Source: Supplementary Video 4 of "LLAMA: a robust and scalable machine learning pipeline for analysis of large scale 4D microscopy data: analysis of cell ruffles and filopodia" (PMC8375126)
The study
The authors built software that segments, separates and tracks surface projections in large 3D time-lapse recordings, and applied it to ruffles (wave-like membrane sheets) and filopodia (spike-like projections) on RAW264.7 mouse macrophages.

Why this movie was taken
It is one of two selected examples of ruffling on cells treated with bacterial lipopolysaccharide (LPS), shown beside the software's output. Left: lattice light sheet fluorescence of Lifeact, an actin label (grey). Right: the corresponding segmentation probability map, coloured by estimated class: green, cell body; blue, ruffle; red, filopodia, including filopodia-like rods inside ruffles; black, background. Both panels are direct captures from the authors' 3D viewer. 30 frames, about 5.3 s apart; printed clock 0 to 152 s. No scale bar; voxels are 0.104 × 0.104 × 0.268 µm. The orientation of the view relative to the slide is not stated.

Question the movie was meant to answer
How do ruffles and filopodia on the cell surface change in shape and position over time, and how does the class map compare with the fluorescence?

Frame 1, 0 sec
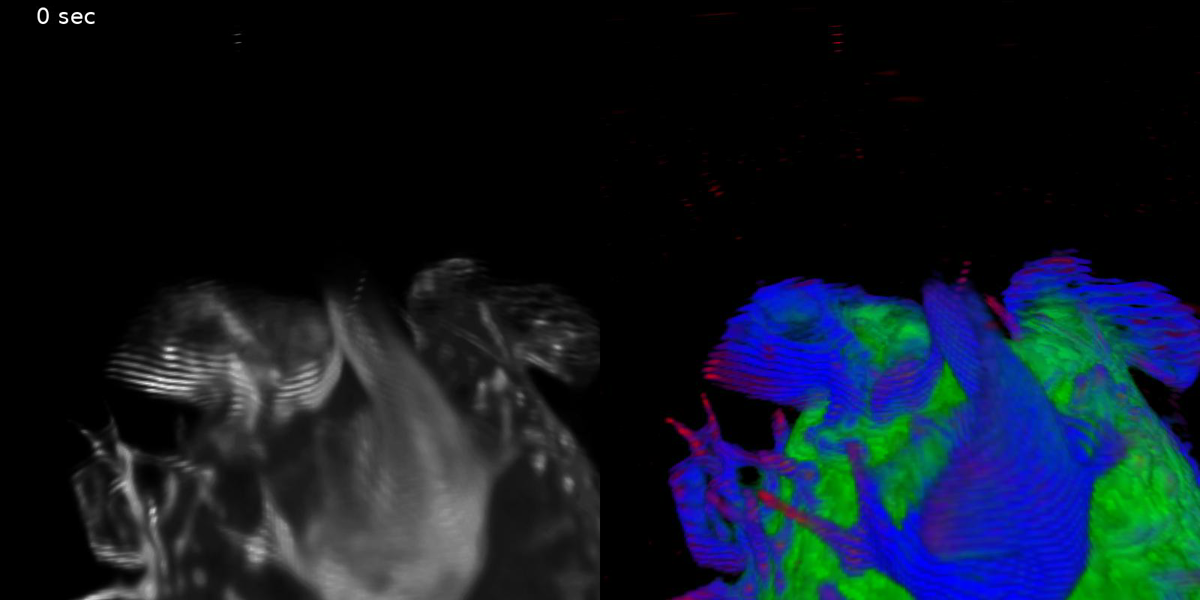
These are RAW264.7 macrophages activated by LPS, a bacterial signal sensed through TLR4, and they already carry large actin-rich folds at the first time point. In macrophages generally, Rac and Arp2/3 drive branched actin networks that push membrane up into ruffles, while bundled filaments stiffen filopodia. Ruffles that fold over or fuse can trap fluid as macropinosomes, which lets the cell sample its surroundings. Lifeact reports where filamentous actin lies, not how fast it assembles.

The largest structure is a broad, tapering sheet rising across the cell body, its Lifeact signal diffuse and continuous, as expected of a sheet-like network; the map classes it almost entirely as ruffle. A second, curved ruffle overhangs the neighbouring edge. Its evenly spaced stripes are probably optical-section steps, so I would not read them as actin bundles, even where the map calls their tips filopodia. At the lower margin, bright rods frame thinner membrane and some end in free spikes, resembling the "tent-pole" ruffles described in LPS-treated macrophages. Between the folds, the cell body is dim apart from scattered actin-rich spots and short ridges.

One frame cannot show which folds are growing or collapsing; the next two and a half minutes test that, and whether the classes follow real structures.

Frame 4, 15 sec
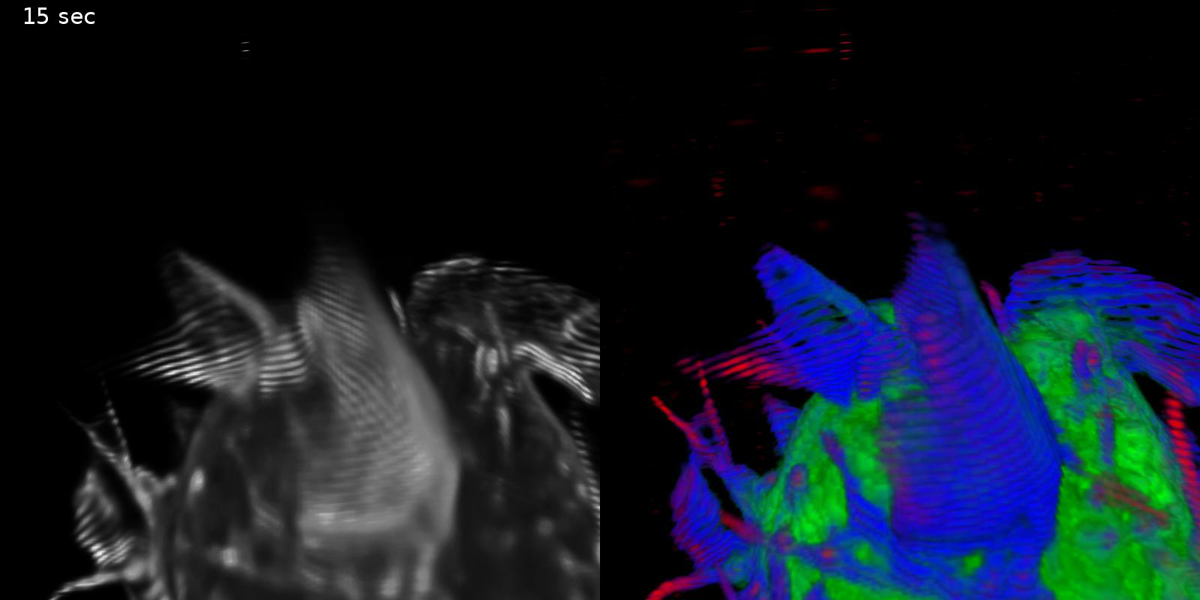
The macrophage is remodelling its large ruffles within seconds, one lengthening while its neighbour is drawn out into points. The central sheet's apex climbs at each time point, while its lower end lifts away from the cell body: a flat, Lifeact-rich rim forms by 5-10 s and the broad connection below it thins to a few strands. New actin at the apex would fit the climb, but in a projected view so would a folded sheet swinging upright. The apex is much dimmer in Lifeact than the base, probably because the sheet thins there.

The neighbouring ruffle goes from a rounded hood to two tapering points, one backed by a continuous actin-rich ridge, with thin gaps in the map between them. Membrane tension between stiffer edges could sharpen it this way. Its lower point gains more filopodia calls, but the even striping continues, so this alone is not evidence of new bundles.

At the lower margin, a free spike lengthens while strands linking the rods to the cell body disappear early, suggesting these supports turn over independently. The far-side ruffle keeps its overall outline, though its lower fold brightens.

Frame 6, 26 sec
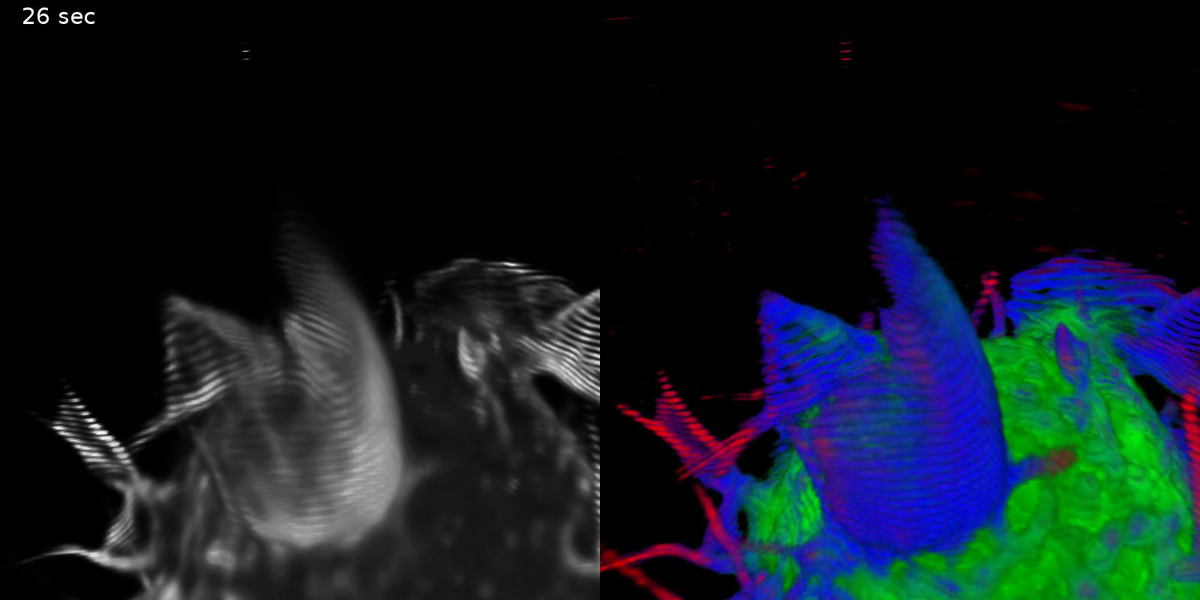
The macrophage is sweeping its main ruffle sideways across its surface, toward the neighbouring ruffle. The sheet's far edge retreats, exposing cell body, while its near side spreads over cell body that was visible before. Its flat lower rim becomes rounded and actin-rich, and the strands below it fade by 26 s, so the whole fold seems to shift over the surface rather than turn on a fixed foot. The apex climbs more slowly and leans the same way, so tilting or curling probably explains more of the movement than growth does. The rounded face, dim toward one side, could be an early cup, but no closure or trapped fluid is visible.

The neighbouring ruffle is partly collapsing: its upper point drops, and its striped lower fan narrows to a strand. The strand crosses the marginal spikes in projection, so contact is unproven.

At that margin, the rod-framed fold collapses to a narrow strip while a bright fork with membrane between its arms takes shape nearby, perhaps as the same supports rearrange. The map now calls the arms filopodia, matching bright Lifeact rods.

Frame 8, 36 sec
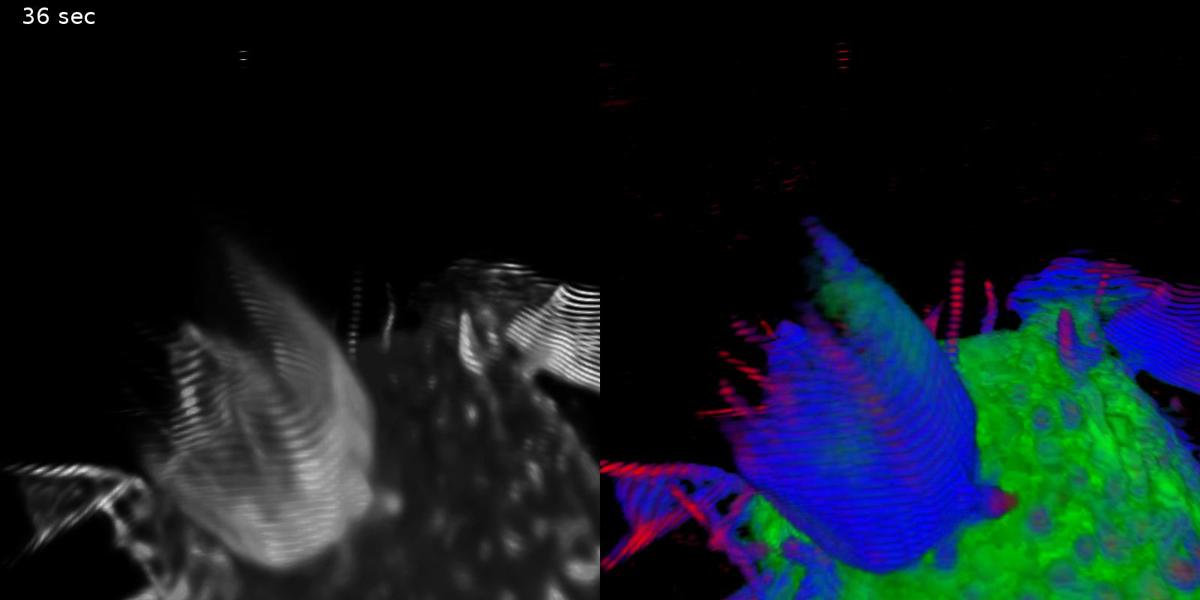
The macrophage is folding its main ruffle onto the neighbouring one, so the two now enclose a cup-like hollow in projection. The central sheet continues its sweep: its far edge uncovers more cell body, and its apex leans over and drops slightly, supporting tilting over growth. The neighbour's upper point sinks and the gap between them narrows. Fusion or a sealed macropinosome cannot be claimed, because one sheet may simply overlap the other.

Along the neighbour's outer edge, the map adds several filopodia, but Lifeact there is faint and striped, so they are uncertain. The map also calls part of the thin apex cell body, probably an error where the signal is dim and smooth.

At the lower margin, the fork swings outward and folds into a single bright band by 31 s. By 36 s membrane spans from this band to a second rod below it, as expected of a tent-pole ruffle. That rod could be the fork's other arm reopening or the lower spike swung up; the interval cannot tell. A thin spike beside the retreating sheet is either newly extended or just uncovered. The far-side fold broadens and brightens, so remodelling is not confined to the central pair.

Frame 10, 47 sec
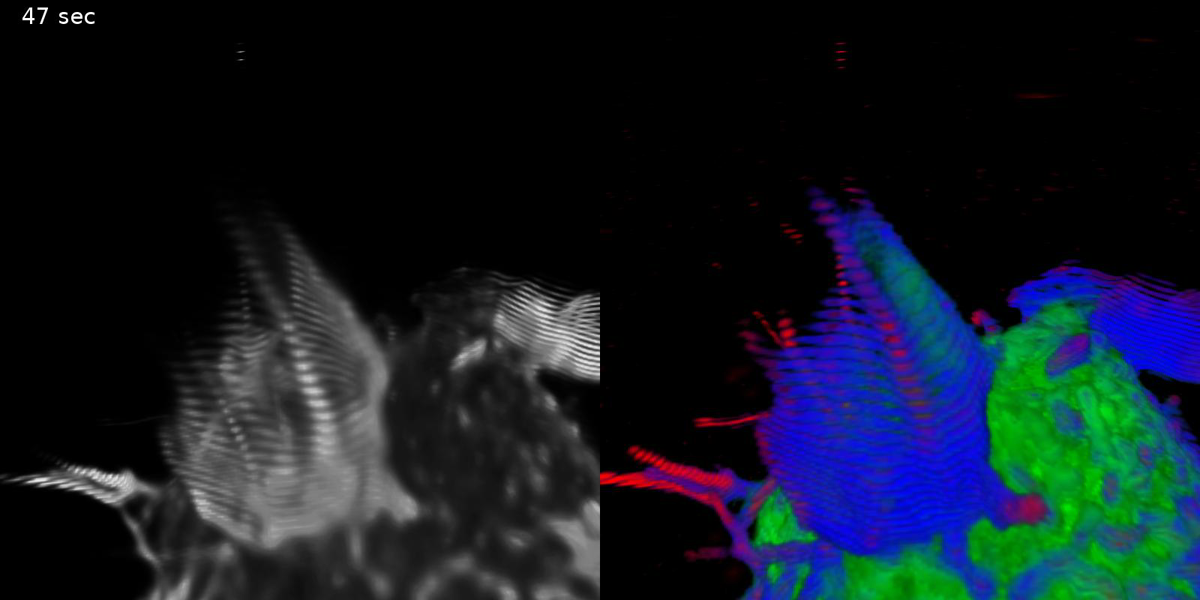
The macrophage is pleating its main ruffle into ridges, and the sideways sweep has stalled. The sheet's far edge stops uncovering cell body and shifts slightly back, while its single apex becomes two narrow points that rise a little. A Lifeact-rich ridge sharpens from one point down the inner face. It crosses many optical sections, so it is probably a real actin-rich rib or tight fold, and the map marks it partly as filopodia. The neighbour's upper point merges into this pleated face in projection, but the cup still has no visible closure.

At the sheet's base, a short foot lengthens over the cell body, and low curved ridges appear nearby.

The fork keeps its membrane web at 42 s, then its arms swing together and the web is no longer visible, so tent-pole ruffles can apparently fold within seconds. The spikes beside the sheet shorten or become hidden. One filopodium on the neighbour's edge persists as a faint, continuous Lifeact line, making that call more credible than I suggested.

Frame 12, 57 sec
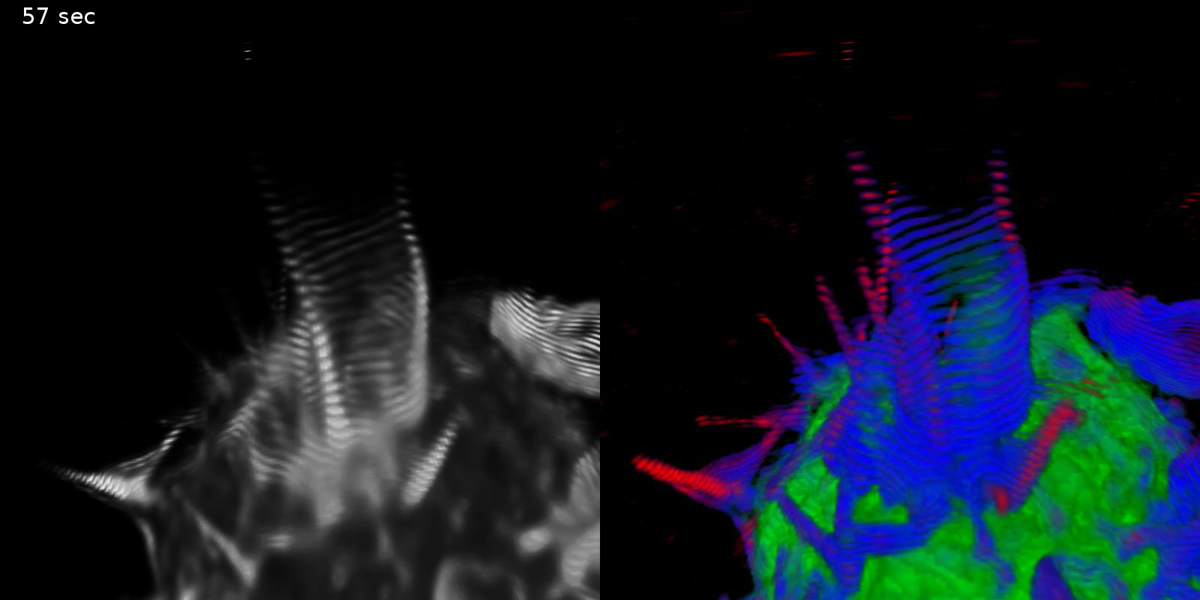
The macrophage is opening its pleated main ruffle into a tent-pole-like sheet. The two points separate and rise as the far edge swings back over cell body it had exposed. Each point now continues into a Lifeact-rich rib extending beyond the thin membrane between them, whose free edge sags inward. Actin bundles holding membrane under tension would probably give this shape. Spreading and unfolding could account for much of the change without rapid new assembly.

The neighbouring part thins and draws in, uncovering cell body and leaving several spikes, so the cup-like hollow is opening rather than closing; this weakens my early-cup reading. The map marks the rib tips as filopodia, in good agreement with Lifeact, but still calls some thin membrane cell body.

The basal foot lengthens, then a bright rod stands beside the sheet, probably the same structure tilted upward. Farther along the cell body, one of the low curved ridges brightens along one side and the map begins to call it ruffle, so a second site of ruffling is starting while the first is still spread. At the margin, one arm of the fork stands up by 52 s with membrane across its base, then leans toward the cell.

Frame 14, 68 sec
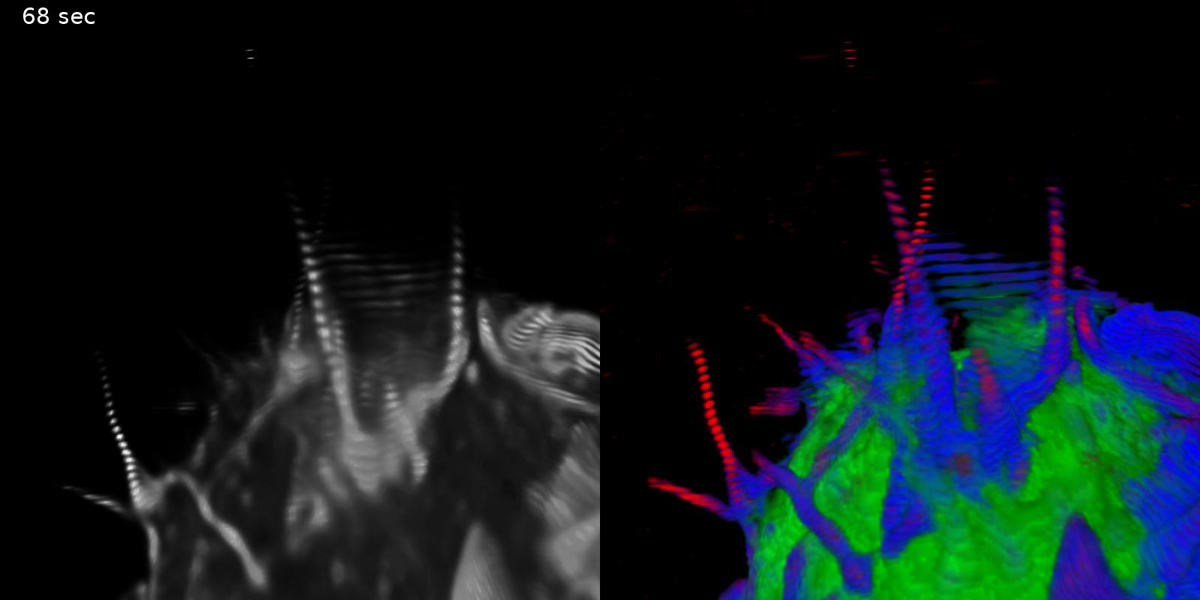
The macrophage is losing the sheet between its ribs while the ribs themselves persist. The two Lifeact-rich ribs splay further, their tips dropping slightly, as the web's free edge sinks and its face dims. By 63 s a slit runs beside one rib, and by 68 s the ribs form a V over exposed cell body. Bundled actin probably outlasts the sheet-like network here, although thinning below detection or rotation could exaggerate the loss. The map still calls some of the faint web cell body, but separates out a thin filopodium crossing one rib.

The neighbouring ruffle collapses further into narrow ridges on the cell body, and the rod beside the sheet shifts to its base.

At the margin, the fork's web folds away by 63 s, and a long filopodium stands upright by 68 s. It could be the earlier spike swung up or its partner lengthened; the 5 s interval cannot tell. The far-side ruffle curls into a rounded fold with no proven closure. The low curved ridge that had begun to brighten rises into a pointed fold by 63 s and then broadens, so new ruffling builds while the web fails.

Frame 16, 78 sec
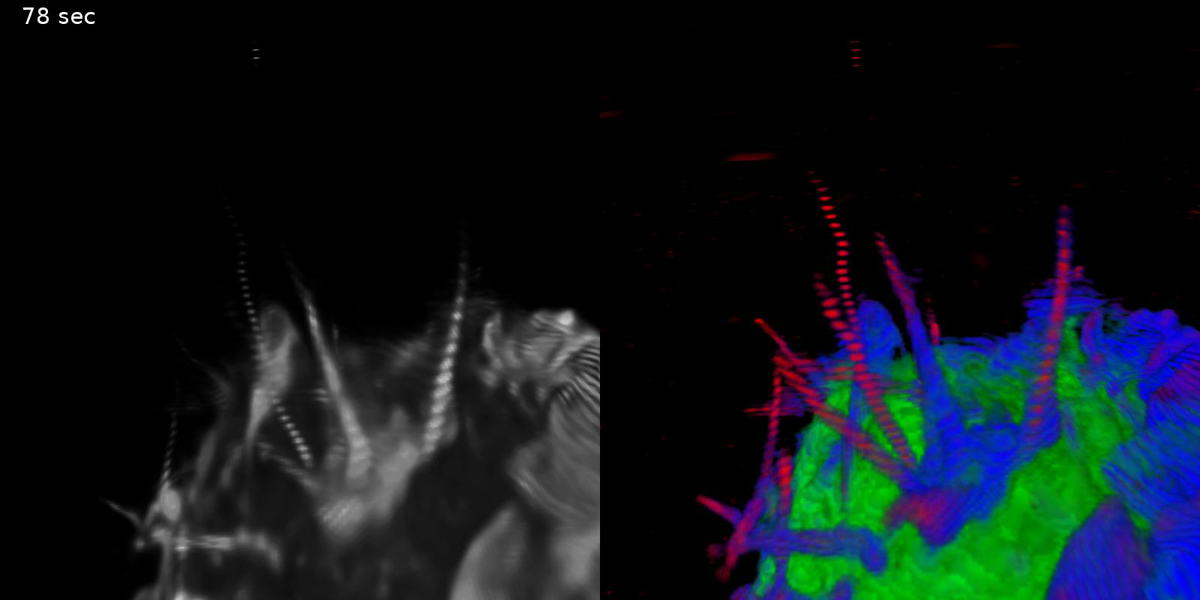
The macrophage finishes dismantling the web, leaving its former ribs as nearly free spikes on a shared actin-rich base. The web's edge sinks further by 73 s, and by 78 s only faint membrane remains low between the ribs. The rib nearer the neighbouring ruffle shortens in view, while the other keeps its length, its tip dropping a little as its root end straightens. Both stay bright, so this supports bundles outlasting the sheet. The surviving base suggests folding or retraction into it, though Lifeact cannot separate this from disassembly.

The thin filopodium that crossed one rib swings clear, confirming the map's earlier separation. It now seems to run down to the base, but two aligned rods could look the same. More rods fan from the base over the cell body, and the neighbouring ruffle's remnant becomes a small rounded lobe. The map's filopodia call within the broad base is less convincing.

At the margin, the upright filopodium drops sharply by 73 s; a fainter one stands nearby at 78 s, identity uncertain. The adjoining ridge swings flat. The far-side fold loses its curl and pleats, showing no evidence of closure, while the pointed fold broadens.

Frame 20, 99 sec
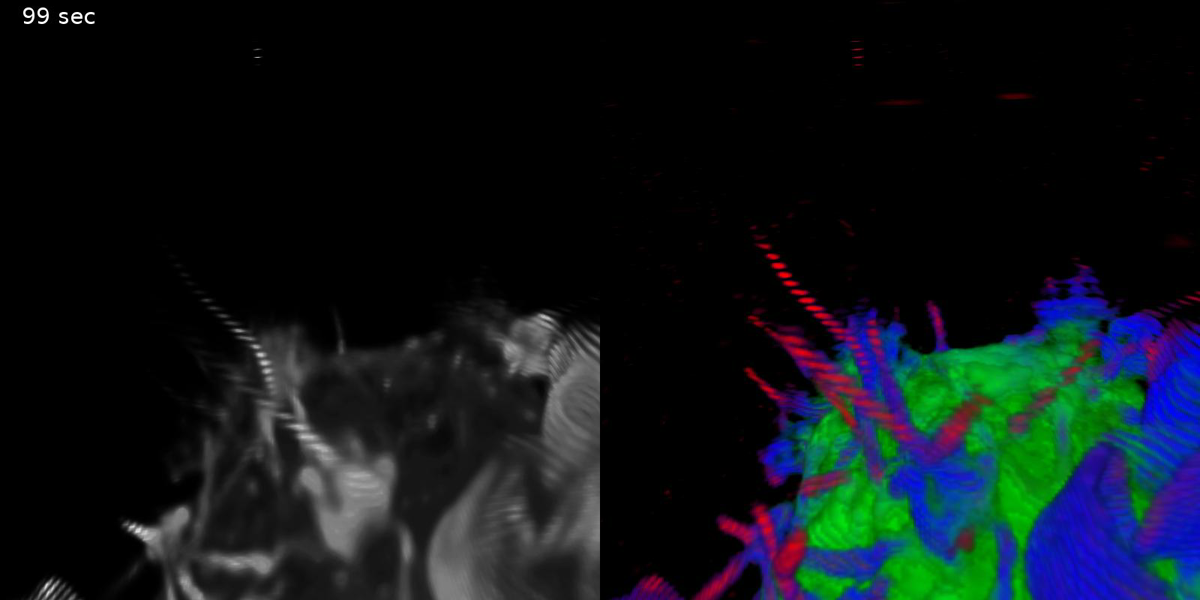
The macrophage swings its surviving rib across the cell surface like a pivoting rod. The rib farther from the neighbouring ruffle stands upright by 84 s, crossing about 20 optical sections (roughly 5 µm). It then leans over its former partner and outward, reaching about 40° from upright by 99 s, or near 3° per second in projection. It stays Lifeact-bright and nearly straight, so an intact actin bundle is probably being turned at its root. Local flow of the cortical actin could do this, and so could twist in the bundle itself, which makes filopodia sweep in other cells (PMC8960877). The partner rib lies down first and is lost among rods near the neighbour's remnant.

In LPS-activated RAW264.7 cells, tent-poles have been reported to twist and constrict the membrane between them into macropinosomes (PMC8355319). These ribs converge in projection, but with little web left between them, I cannot claim capture. The shared base sends out two short legs by 89 s, then contracts into a compact, Lifeact-rich lump with raised corners.

At the margin, a filopodium rises at 84 s, folds into a bright, briefly webbed fork, then shrinks in view. Meanwhile, the pointed fold and the far-side ruffle enlarge, so ruffling activity is shifting across the surface. The map follows the rib well, though its shorter rods on the cell body are faint in Lifeact.

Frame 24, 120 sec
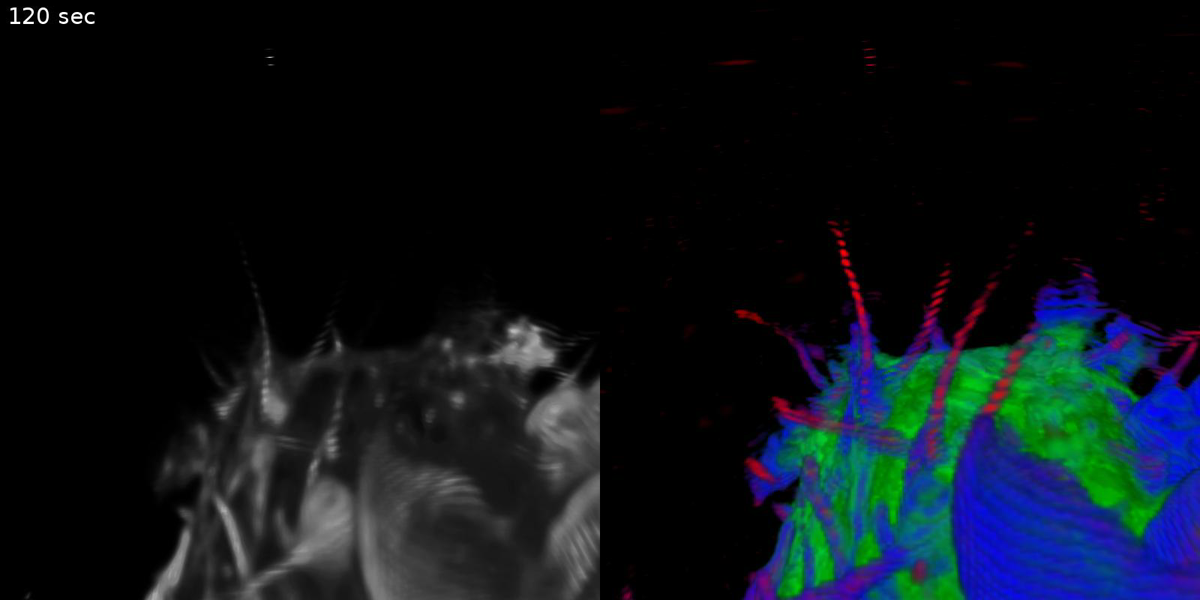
The macrophage sweeps its surviving rib down across its flank while a new large sheet takes over the adjacent surface. The rib passes through pointing straight outward at about 110 s, points toward the lower margin by 115 s and holds there at 120 s, still attached to the actin-rich base, which rounds into a smooth bulb. Since 84 s it has turned about 125° in projection, near 4° per second, which supports pivoting at the root. The long spike that seemed to continue the rib at 99 s was mostly a separate filopodium aligned with it: it stays behind, then swings upright by 115 s.

Another rod rooted near the base, possibly the lost partner rib, leans the opposite way and reaches past the cell edge, so neighbouring bundles are not simply carried together by one cortical flow. Its faint tip could reflect extension or tilting.

The pointed fold spreads over the cell body and meets or overlaps the bulb, probably through new branched actin plus tilting, while the far-side ruffle draws in and curls, without proven closure. The marginal fork gives way to parallel ridges. The map's rod at the pointed fold's apex preceded contact and is barely visible in Lifeact, so it need not be a tent-pole.

